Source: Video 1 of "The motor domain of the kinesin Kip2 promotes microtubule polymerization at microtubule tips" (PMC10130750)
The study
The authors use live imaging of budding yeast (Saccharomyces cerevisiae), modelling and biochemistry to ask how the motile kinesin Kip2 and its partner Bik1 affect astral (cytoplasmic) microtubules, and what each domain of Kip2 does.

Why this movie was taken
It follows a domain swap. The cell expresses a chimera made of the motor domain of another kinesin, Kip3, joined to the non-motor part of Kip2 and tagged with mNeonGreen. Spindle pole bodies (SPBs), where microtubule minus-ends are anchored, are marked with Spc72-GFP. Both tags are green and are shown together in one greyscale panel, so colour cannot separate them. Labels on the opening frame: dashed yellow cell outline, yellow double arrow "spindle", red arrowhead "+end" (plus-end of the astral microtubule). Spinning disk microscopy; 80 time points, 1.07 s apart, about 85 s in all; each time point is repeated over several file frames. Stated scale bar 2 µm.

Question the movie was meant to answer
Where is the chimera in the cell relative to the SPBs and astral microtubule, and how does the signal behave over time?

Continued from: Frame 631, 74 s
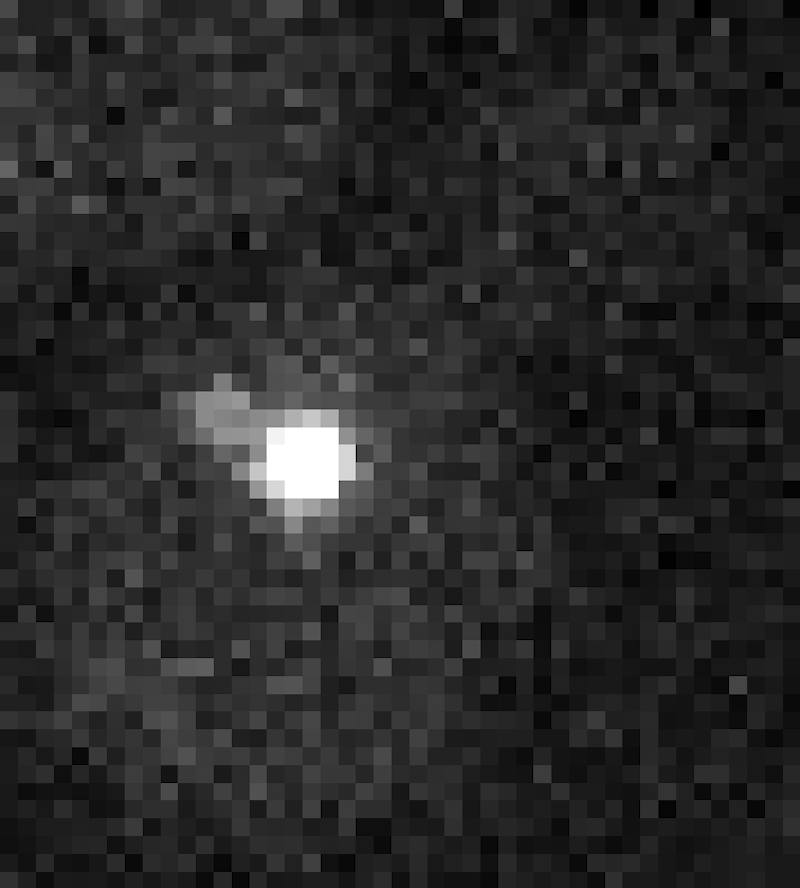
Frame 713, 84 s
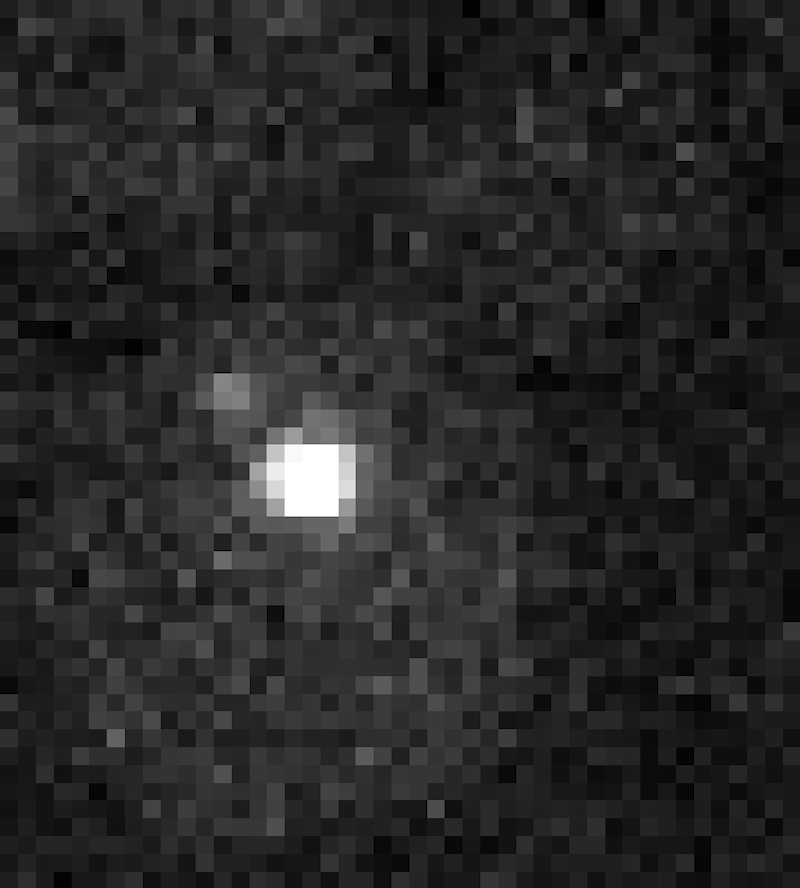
The spindle opens out again as its poles rotate: between 74 and 78 s the bright SPB slips about 0.1 µm deeper into the mother, the broad smudge of the dim SPB tightens into a small spot, and projected separation recovers partly, to about 0.85–1 µm, before levelling off. This fits a spindle tilting back toward the focal plane and weakens the idea of true shortening at 74 s. The bridge between the poles thins as they separate, as expected if it was mostly blur rather than chimera on spindle microtubules.

The compact body at the bright SPB persists to the end, and no arm or consistent excess of signal appears on any side away from the dim SPB, so renewed astral outgrowth is not evident. In this cell the chimera marked a plus-end that grew, shortened and closed on its pole early on; afterwards only pole-proximal signal remained, from chimera, Spc72-GFP or both, probably with a very short microtubule. Whether the Kip3 motor kept that microtubule short cannot be told from one cell that also lacks native Kip2, because losing Kip2 alone shortens cytoplasmic microtubules (PMC4758950).

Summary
In this preanaphase yeast cell, Spc72 anchors astral microtubule minus-ends at each SPB, and a Kip3 motor carrying Kip2's non-motor part marks the microtubule beyond the pole. The cell lacks native Kip2, and the chimera sits at the KIP3 locus. At 0 s, a short arm ran from the bright, bud-facing SPB toward the neck. The microtubule lengthened from about 0.5 to 0.75 µm by 10–11 s, then shortened to about 0.45 µm by 18 s, while its plus-end focus went on brightening until about 16 s and then held. Chimera was thus probably arriving faster than it left, and stayed on the end as it shrank. The remaining projection swung and shortened slowly through 29 s, then rounded into a compact body by about 31 s, when signal there fell by about a third. No distinct arm returned by 84 s, which fits a very short microtubule, although tilt out of focus is possible. (Early times run up to about 4 s ahead of the cell, because the first time point is held; lengths assume the companion movie's image scale.)

Meanwhile the bright SPB moved deeper into the mother, mostly between 16 and 31 s. The spindle moved again at 53–63 s and reoriented at 63–78 s; changes in pole separation were partly reversed, probably by tilting, and anaphase elongation was not evident.

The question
The movie answers in part. The chimera occupies the short astral microtubule of the bright SPB and concentrates at its plus-end, because Spc72 should stay at the pole. It does so while that end grows (to 10–11 s) and while it shortens (to 18 s and probably about 29 s), and no signal is resolved along the nuclear spindle, where native Kip3 also binds (PMC6754230). The companion movie of a Kip2 construct looks similar: its plus-end focus rides a shortening microtubule back to the bright SPB and merges there. From about 31 to 84 s only pole-proximal signal remains, which may be chimera, Spc72-GFP or both. Saturation hides exchange, and no outward-walking spot was resolved. The movie therefore shows neither how chimera reached the plus-end nor whether its motor shortened the microtubule.

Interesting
1. The bright SPB starts nearest the neck, but retreats until both SPBs lie at similar distances from it, with the spindle roughly crosswise to the mother–bud axis. The retreat begins only after the microtubule has started to shorten, so losing a long astral microtubule may weaken spindle positioning. The movement and order are clear; the cause is uncertain. Compare chimera, Kip2 and kip2Δ cells in 3D, with tubulin and cortex labelled.

2. Only the bright SPB shows an arm. The chimera may inherit Kip2's loading bias toward one pole (about fourfold for an immobile Kip2, PMC6754230), but Spc72 asymmetry could explain the brightness. The difference is clear, its origin is not. Use separate colours, mark old and new SPBs, and remove Bik1 or Kar9.

3. Growth turned to shortening while the plus-end was still gaining chimera. Crowded Kip3 motors might trigger shrinkage, but shortening also occurs in the companion Kip2 movie, where a short projection later reappears, and this is one event. Confidence in a causal link is low. Measure tip intensity against length in many cells, with a motor-dead chimera as control.

